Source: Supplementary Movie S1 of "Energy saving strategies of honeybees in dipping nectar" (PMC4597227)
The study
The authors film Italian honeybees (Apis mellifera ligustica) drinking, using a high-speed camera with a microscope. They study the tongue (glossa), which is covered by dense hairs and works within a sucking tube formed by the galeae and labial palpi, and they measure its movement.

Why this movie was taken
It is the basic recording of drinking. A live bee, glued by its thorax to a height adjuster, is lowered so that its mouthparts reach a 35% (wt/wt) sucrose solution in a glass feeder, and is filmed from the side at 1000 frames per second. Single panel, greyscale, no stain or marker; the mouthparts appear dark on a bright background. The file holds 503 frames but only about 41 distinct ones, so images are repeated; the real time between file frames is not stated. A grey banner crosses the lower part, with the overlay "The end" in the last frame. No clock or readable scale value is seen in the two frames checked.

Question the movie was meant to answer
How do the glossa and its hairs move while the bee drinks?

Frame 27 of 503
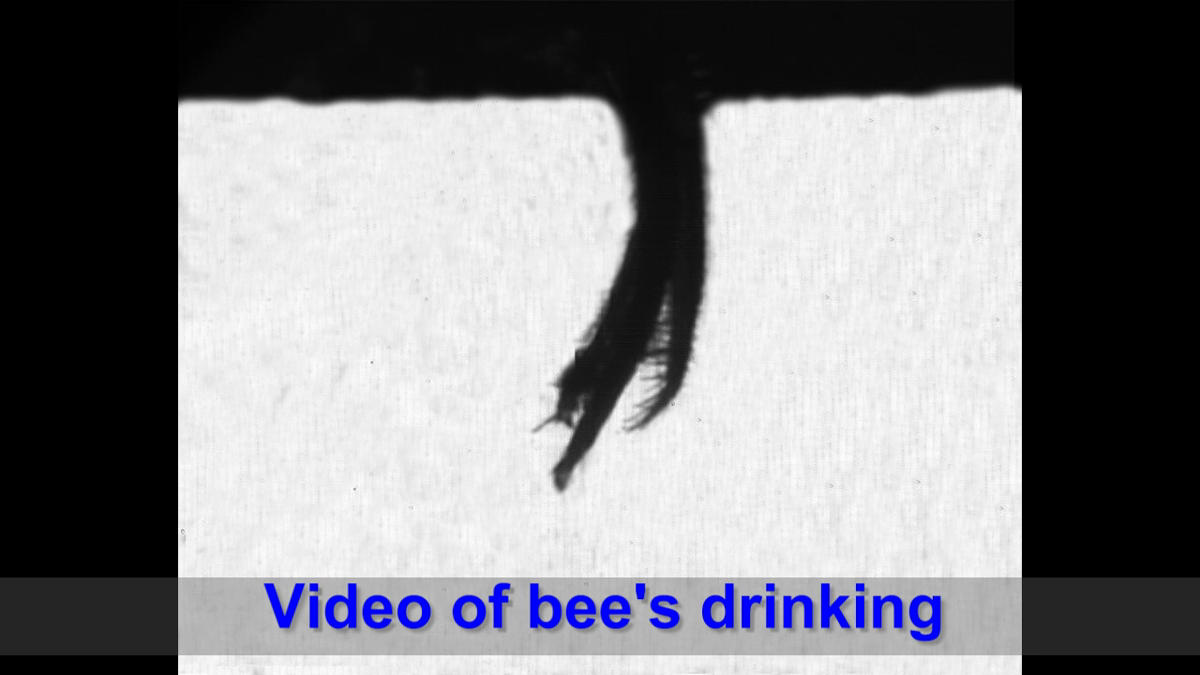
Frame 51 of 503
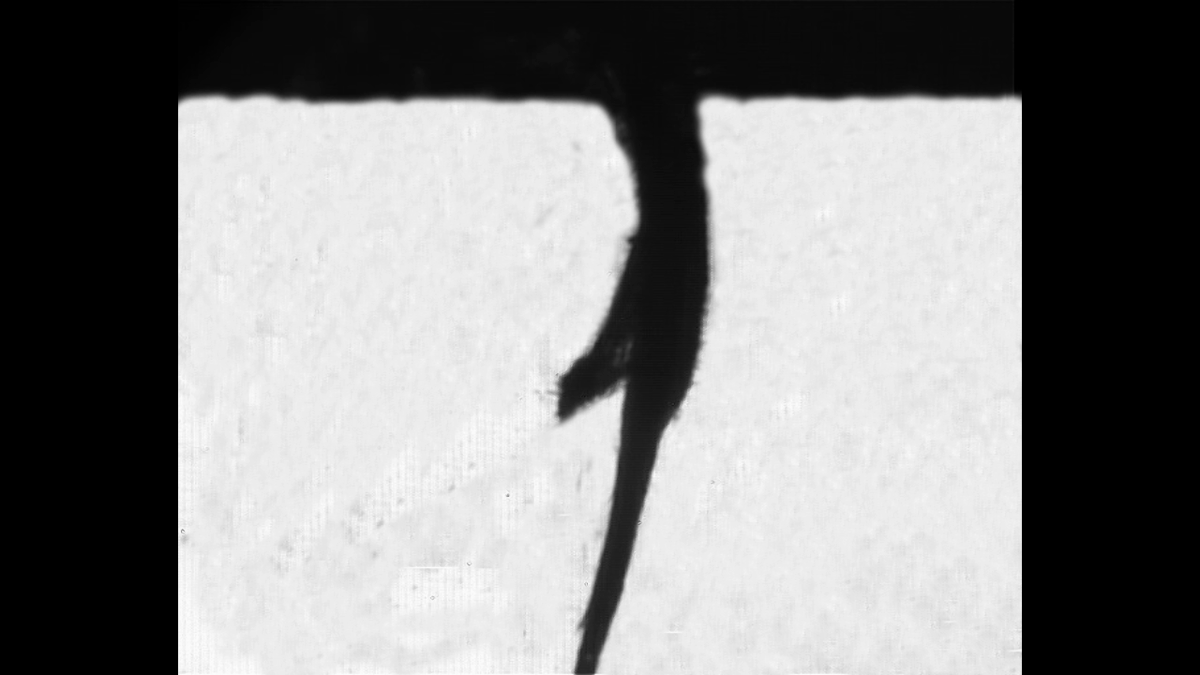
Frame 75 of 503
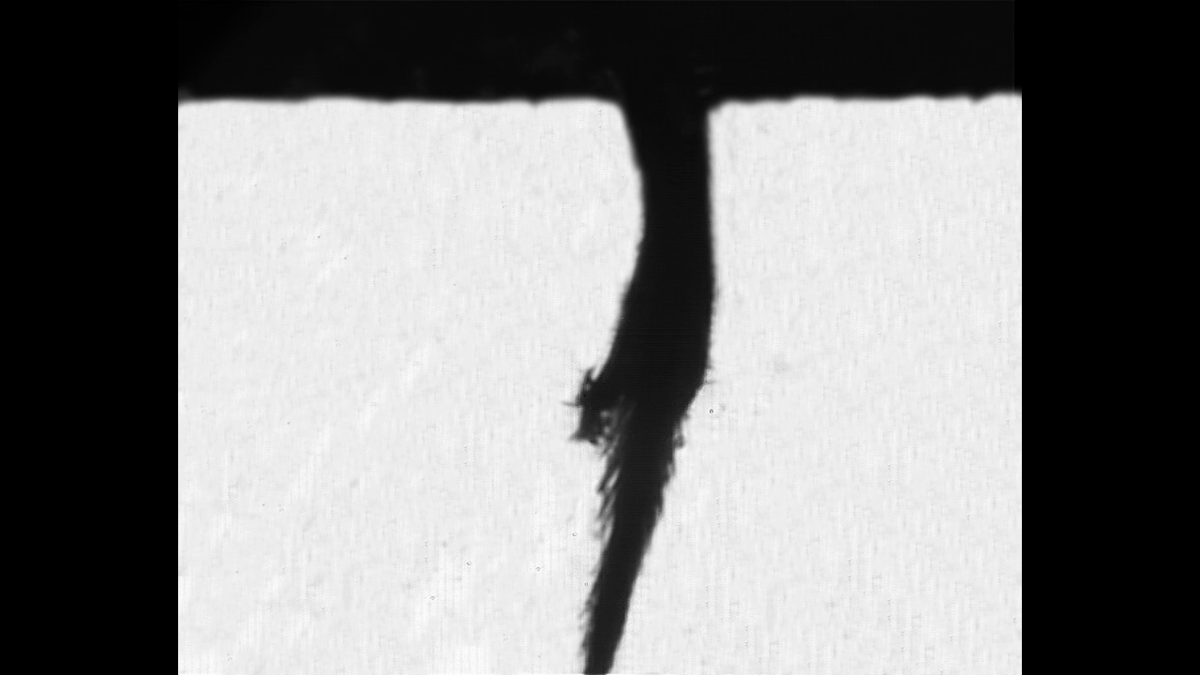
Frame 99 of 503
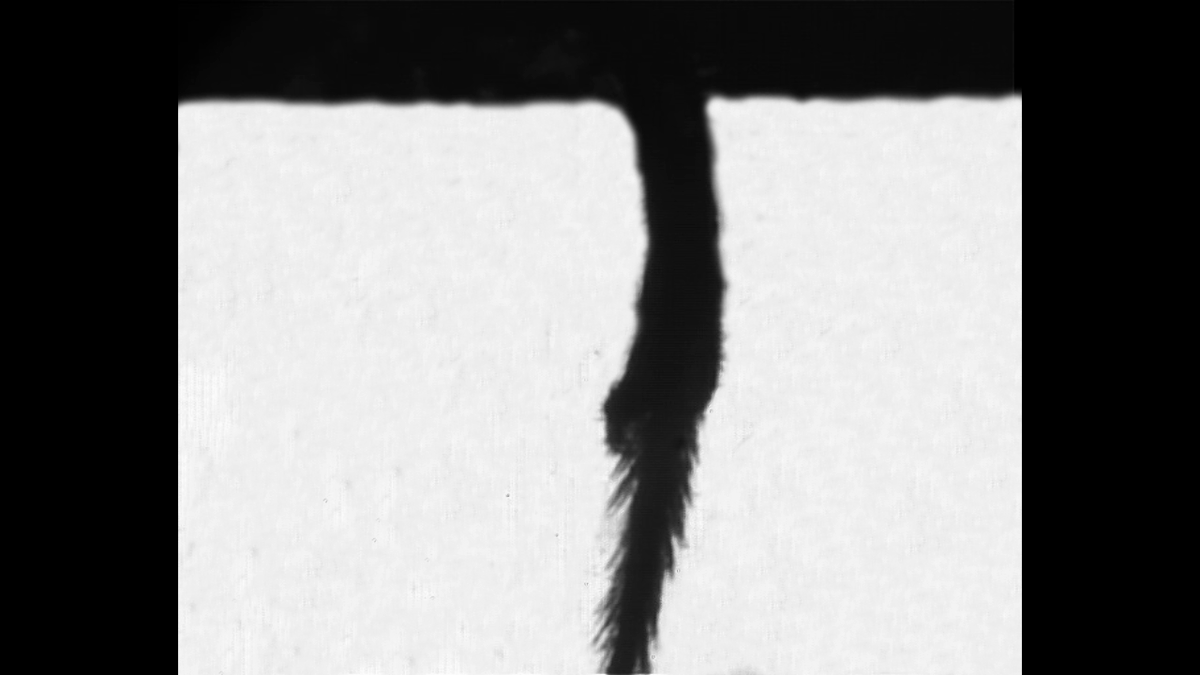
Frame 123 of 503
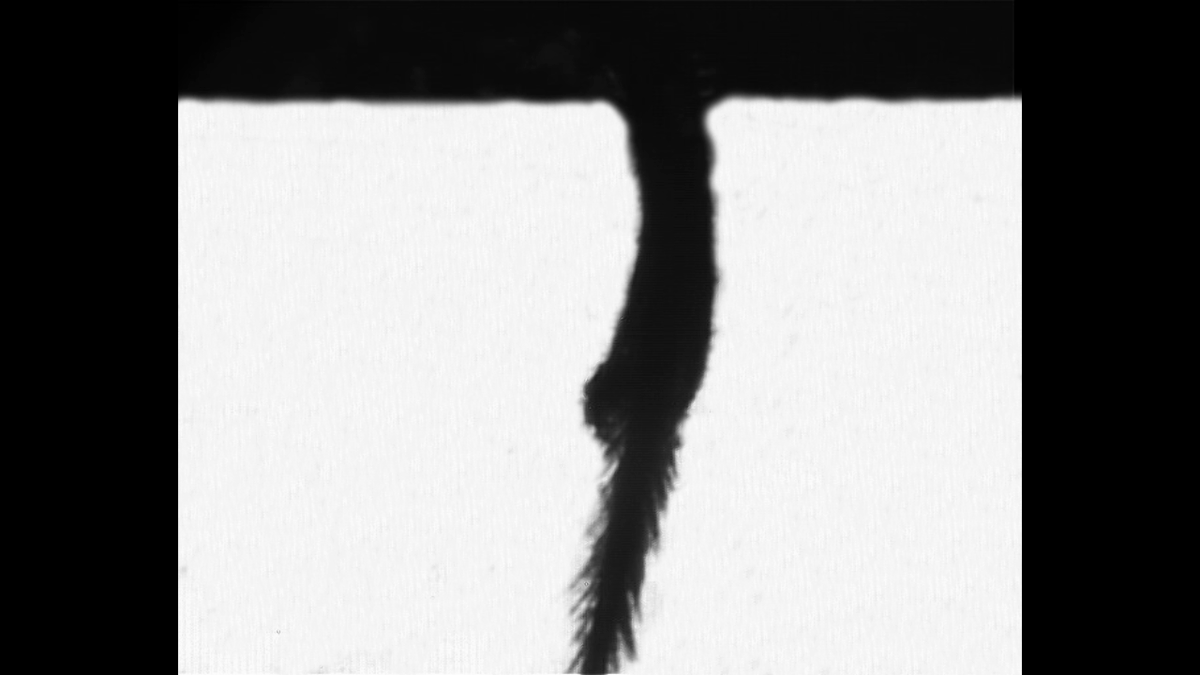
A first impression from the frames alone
Hair lifting appears to spread from the sheath end toward the tongue tip. Seen: the shaft is almost smooth in frame 51. In frame 75 separate hairs stand off it near the sheath while the farther stretch is still nearly smooth. By frame 99 both stretches bristle. Inference: the tongue may raise its hairs in a base-to-tip sequence, for example if its segments lengthen in turn, rather than switching them all at once. Known from other work cited in the notes: hair erection follows segment lengthening and is out of step with tongue movement, so late erection itself is not new. The spatial order is the less explained part. A hairier stretch newly slid out of the sheath could mimic it.

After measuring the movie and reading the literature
Bee tongue hairs lift first near the sheath
In one image of one filmed lick, the bee's tongue hairs stood mostly out near the sheath but only about half out farther along; this cannot tell whether lifting spreads outward or a bristlier stretch had just slid out.

The deciding test could not be passed: hair rows cannot be matched across the two gaps that matter. What follows is one intermediate image of one stroke of one bee.

A honeybee shoots its tongue into nectar with the hairs flat and draws it back with them raised. The first reader saw lifting seem to start near the sheath and spread outward.

The movie has 21 distinct images. Matched to the times printed in Fig. 1, they are 20 ms apart, so the claim rests on 40, 60 and 80 ms. The source puts the end of protraction at 50 ms.

I straightened the tongue and measured its silhouette. At 40 ms it is smooth. At 60 ms the stretch near the sheath has done 84% of the widening it shows by 80 ms; farther out, 46%. This holds at four grey thresholds, on both edges, and without the zone where the palps overlap. So the unevenness is there. But the far stretch is not still smooth: it is already a third wider than before. Lifting had begun everywhere in view. The change is close to a step on the left edge and more graded on the right, and the tip is out of view.

Is this an order of lifting, or a bristlier piece newly slid out? From 80 ms on, tufts match well and move back together, so the tracking works; across 40-60-80 ms it fails. Reading Fig. 2 by eye, about 0.17 mm remained to emerge at 40 ms, some 52-58 px, or about half that if the movie runs 2 ms ahead, as the tip position suggests. The bristly zone is about 80 px. Sliding then explains a third to two thirds of it. A timing error of 2-3 ms the other way would explain all. One more test went against a lasting wave: in tissue followed from 80 ms, the width grows almost equally along the tongue, with no outward order except in one bin cut by the picture edge. I put a real base-first lead at about 0.35 and sliding alone at 0.4. Whether segments lengthen in turn is untested.

The source paper does not describe order along the tongue; Fig. 1 omits the 60 and 80 ms images. The nearest paper I opened, a review by the same group, reports averaged hair angle tracking averaged segment length and describes hairs as able to deploy synchronously. The likeliest place for a spatial pattern, a 2015 J Exp Biol paper, could not be opened, so 'not found in print' is weakly held.

To decide: follow single hair rows at 1000 frames per second from 40 to 80 ms, whole tongue in view, over many strokes and bees.

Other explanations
1. Newly emerged stretch only: hairs leaving the tube after 40 ms splay at once, the rest lifts evenly. For: about 52-58 px was still to emerge at nominal time; left edge shows a step and the far plateau is flat at 0.42-0.51; after 80 ms tracked tissue widens evenly. Against: estimated sliding falls short of the 80 px zone; right edge is graded. Probability 0.4.
2. Even lifting with hair length, density or final angle differing along the tongue. For: the far part is about half lifted at the same time. Against: each position is scaled by its own 80 ms width and the gap stays; but image position is not the same tissue between frames. Probability 0.15.
3. Passive splaying by flow or by the moving palps and galeae. For: they change posture between frames 51 and 75. Against: the gap stays when the palp zone is left out and on the palp-free right edge. No direct test. Probability about 0.08.
4. Image artefact. Against: exact repeats without blending, stable over four thresholds, frame 51 smooth under the same measure. Probability about 0.02.

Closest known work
Nearest opened: PMC8465255 (review, same group). Same: hair erection is out of step with tongue movement, and mean hair angle tracks mean segment length (concordance 0.99 alive, 0.96 dead); hairs 'could deploy and fold synchronously'. Differs: averages only, in the passages read; no order along the tongue. Left as new: only the unevenness along the tongue at about 60 ms, in one image.
PMC4597227 (source, opened): late erection, no spatial order.
PMC12818393 (passages opened): bumblebee hair spacing and intake; no erection order in those passages.
Not opened and the likeliest to contain it: Wu, Zhu, Yan, Yang 2015 J Exp Biol (erection pattern and section-wise wettability of glossal hairs); Zhao, Wu, Yan 2015 J Appl Phys; Zhu 2016 J Insect Behav (known from the reference list; the first was searched by title and not returned).

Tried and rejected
Hair-row matching: works from 80 ms on as a positive control (shifts of about 27-30, 21-23, 15 px per 20 ms toward the sheath; correlation 0.81-0.94 against 0.45-0.63 for the next best; near-equal at all well-matched positions), but fails at 51-75 and 75-99. Moving frame 51 by 20-80 px to mimic sliding leaves the far plateau at about 0.25-0.5. Tissue-tracked widening after 80 ms shows no outward order, which goes against a lasting wave. Fig. 2 was read by eye. Segment spacing cannot be read in a silhouette; no segment lengthening was measured.

